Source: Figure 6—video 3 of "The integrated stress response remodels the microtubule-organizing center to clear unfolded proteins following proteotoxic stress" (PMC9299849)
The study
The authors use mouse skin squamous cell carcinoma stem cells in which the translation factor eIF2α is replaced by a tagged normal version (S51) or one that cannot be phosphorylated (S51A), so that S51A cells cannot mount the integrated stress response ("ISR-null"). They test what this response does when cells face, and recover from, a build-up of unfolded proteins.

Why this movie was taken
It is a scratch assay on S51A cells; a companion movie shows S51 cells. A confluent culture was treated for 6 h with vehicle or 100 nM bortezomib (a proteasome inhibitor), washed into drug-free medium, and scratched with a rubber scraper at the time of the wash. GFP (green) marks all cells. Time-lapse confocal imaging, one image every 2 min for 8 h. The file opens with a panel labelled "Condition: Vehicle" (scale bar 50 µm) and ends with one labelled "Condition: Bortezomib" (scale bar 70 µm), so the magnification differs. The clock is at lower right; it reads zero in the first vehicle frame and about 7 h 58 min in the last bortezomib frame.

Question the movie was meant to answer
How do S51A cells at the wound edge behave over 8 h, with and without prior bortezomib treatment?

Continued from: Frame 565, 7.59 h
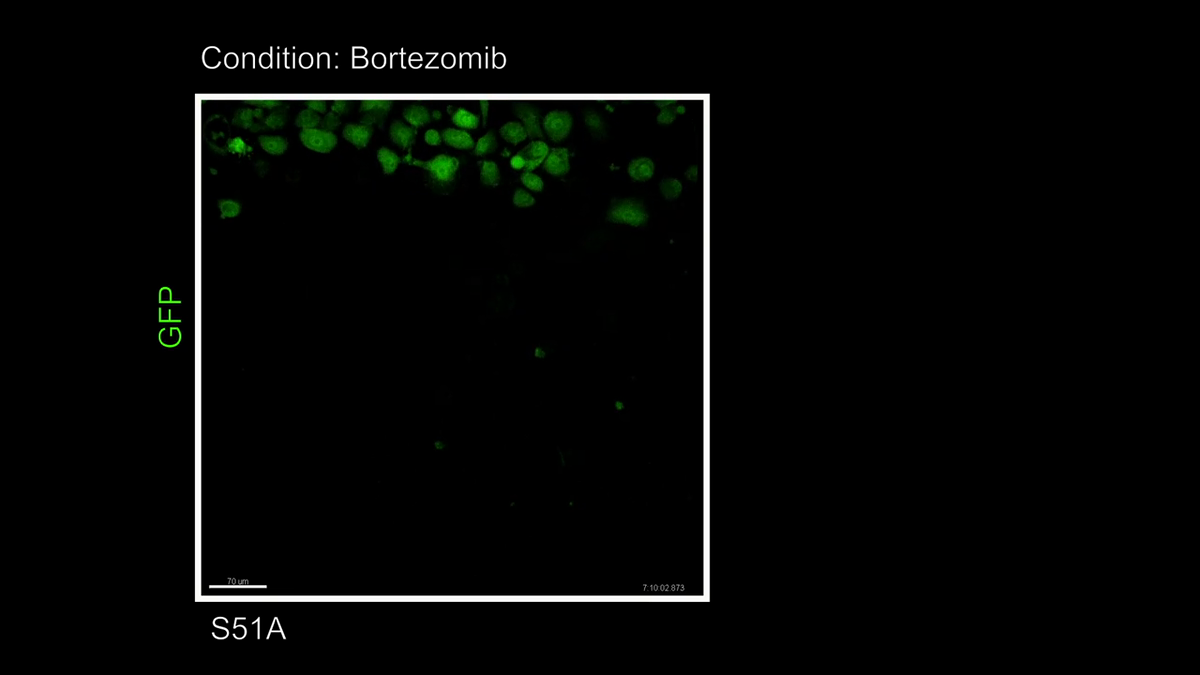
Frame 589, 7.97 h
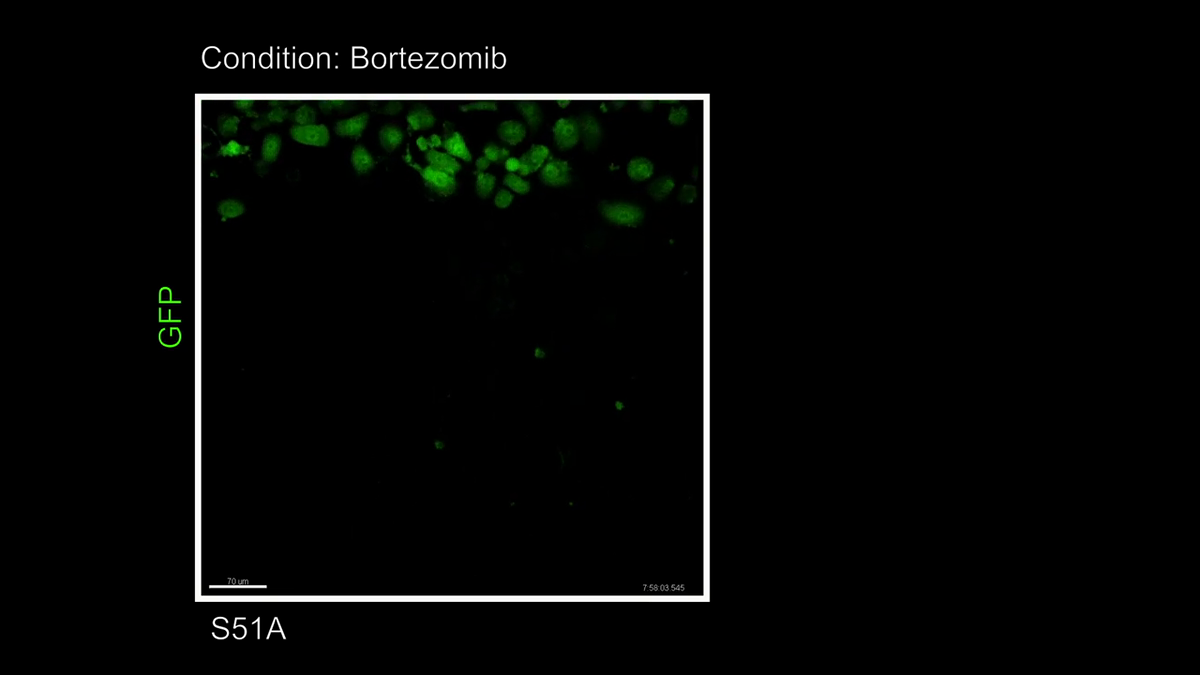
Nearly 8 h after washout, some S51A survivors have regained enough motility to crawl toward the wound, but damage persists and no shared front has formed. Behind the bright central edge cell, one follower lengthens to a wedge and moves about 35 µm woundward (0.7 µm/min), while its neighbour gains about 27 µm. The edge cell's body gains less than 10 µm, so the followers crowd against it. The departing cell slides another 30 µm along the margin, leaving the beaded strand on the bright cell, which supports a stretched membrane tether.

The sphere that rounded by about 7 h stays single to 7 h 50 min, then becomes two similar, smooth bodies from 7 h 52 min that stay paired to the end. This is most likely a division, and a slow one: about 50 min rounded, against roughly 15-25 min in the vehicle sheet. Residual proteasome block could delay anaphase, which needs cyclin B and securin destroyed. The bodies are not followed to respreading, so fragmentation remains possible. A nearby oval cell shrinks by about 7 h 34 min and becomes lobed with a small sphere beside it, probably a late apoptosis.

Recovery thus appears partial, but attributing the deficit to the missing stress response requires the S51 comparison.

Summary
A scratch gives S51A carcinoma stem cells a free edge. They can then crawl outward using actin protrusions, integrin adhesion and myosin contraction, while junctions offer some coordination. In the vehicle culture, cells first moved individually, often sideways, and from about 5 h 20 min one part of the margin aligned locally. Its fastest cell crawled at 1-1.7 µm/min until about 7 h 30 min, then slowed to about 0.55 µm/min. About eleven likely divisions occurred between 0 and 7 h 52 min, with most daughters respreading, yet the wound stayed largely open.

In the bortezomib culture, cells collapsed, blebbed and fragmented from the first 18 min. The last clear early collapse came near 4 h 24 min; older remnants then broke up, and one more cell probably died near 7 h 34 min. Proteotoxic damage probably outlasted the drug: in myeloma cells pulsed with bortezomib, only 11-26% of chymotrypsin-like activity returned within 6 h (PMC3584083). In other cancer cells, bortezomib triggers eIF2α phosphorylation through HRI, and losing HRI promotes apoptosis (PMC2873330); S51A cells lack this brake. Survivors first moved little, then drifted sideways or back. From about 6 h some became angular, and two followers moved 27-35 µm woundward by the end, without a shared front.

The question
The movie clearly shows how S51A cells behaved in these two fields. Without stress, they advanced unevenly and kept dividing: by 7 h 32 min (frame 3.60 h) the margin lay typically 90-100 µm farther out than at zero (0.00 h). After bortezomib, cells died within the sheet (4.97 h), survivors made little lasting progress, and at 7 h 58 min (7.97 h) the margin had gained only about 20 µm. Measured from their bars, both panels have nearly the same displayed scale, so these distances can be compared. In the companion S51 movie, the margin gained roughly 220 µm after vehicle and 135 µm after bortezomib. S51A cells therefore lost far more of their advance to the drug, which fits a need for the stress response, but their vehicle sheet was also slower. With one field per condition, and cell loss mixed with impaired crawling, the cause is only partly answered.

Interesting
1. Survivors crawled along the margin, one about 50 µm between roughly 5 h 54 min and 7 h 10 min, without closing it. Outward polarity or adhesion may recover later than motility. Moderate confidence; crowding or cell loss could also explain it. Image F-actin, paxillin and Golgi orientation, and track single survivors.

2. Death was staggered over hours, with neighbours surviving, and one survivor probably engulfed a lobed remnant near 4 h 20 min. Cells may differ in misfolded-protein load or proteasome recovery. The staggering is clear; its cause is a guess. Combine a caspase-3 reporter with a proteasome-activity reporter, and test whether briefly slowing translation rescues cells.

3. Only one probable division followed bortezomib, at about 7 h 52 min, against about eleven in vehicle. That cell stayed rounded for about 50 min, compared with roughly 15-25 min in vehicle cells, as expected if slow destruction of cyclin B and securin delays anaphase. Most survivors never rounded, so an earlier arrest is also plausible. Low to moderate confidence, given one event and fewer cells. Use FUCCI, EdU and phospho-histone H3.

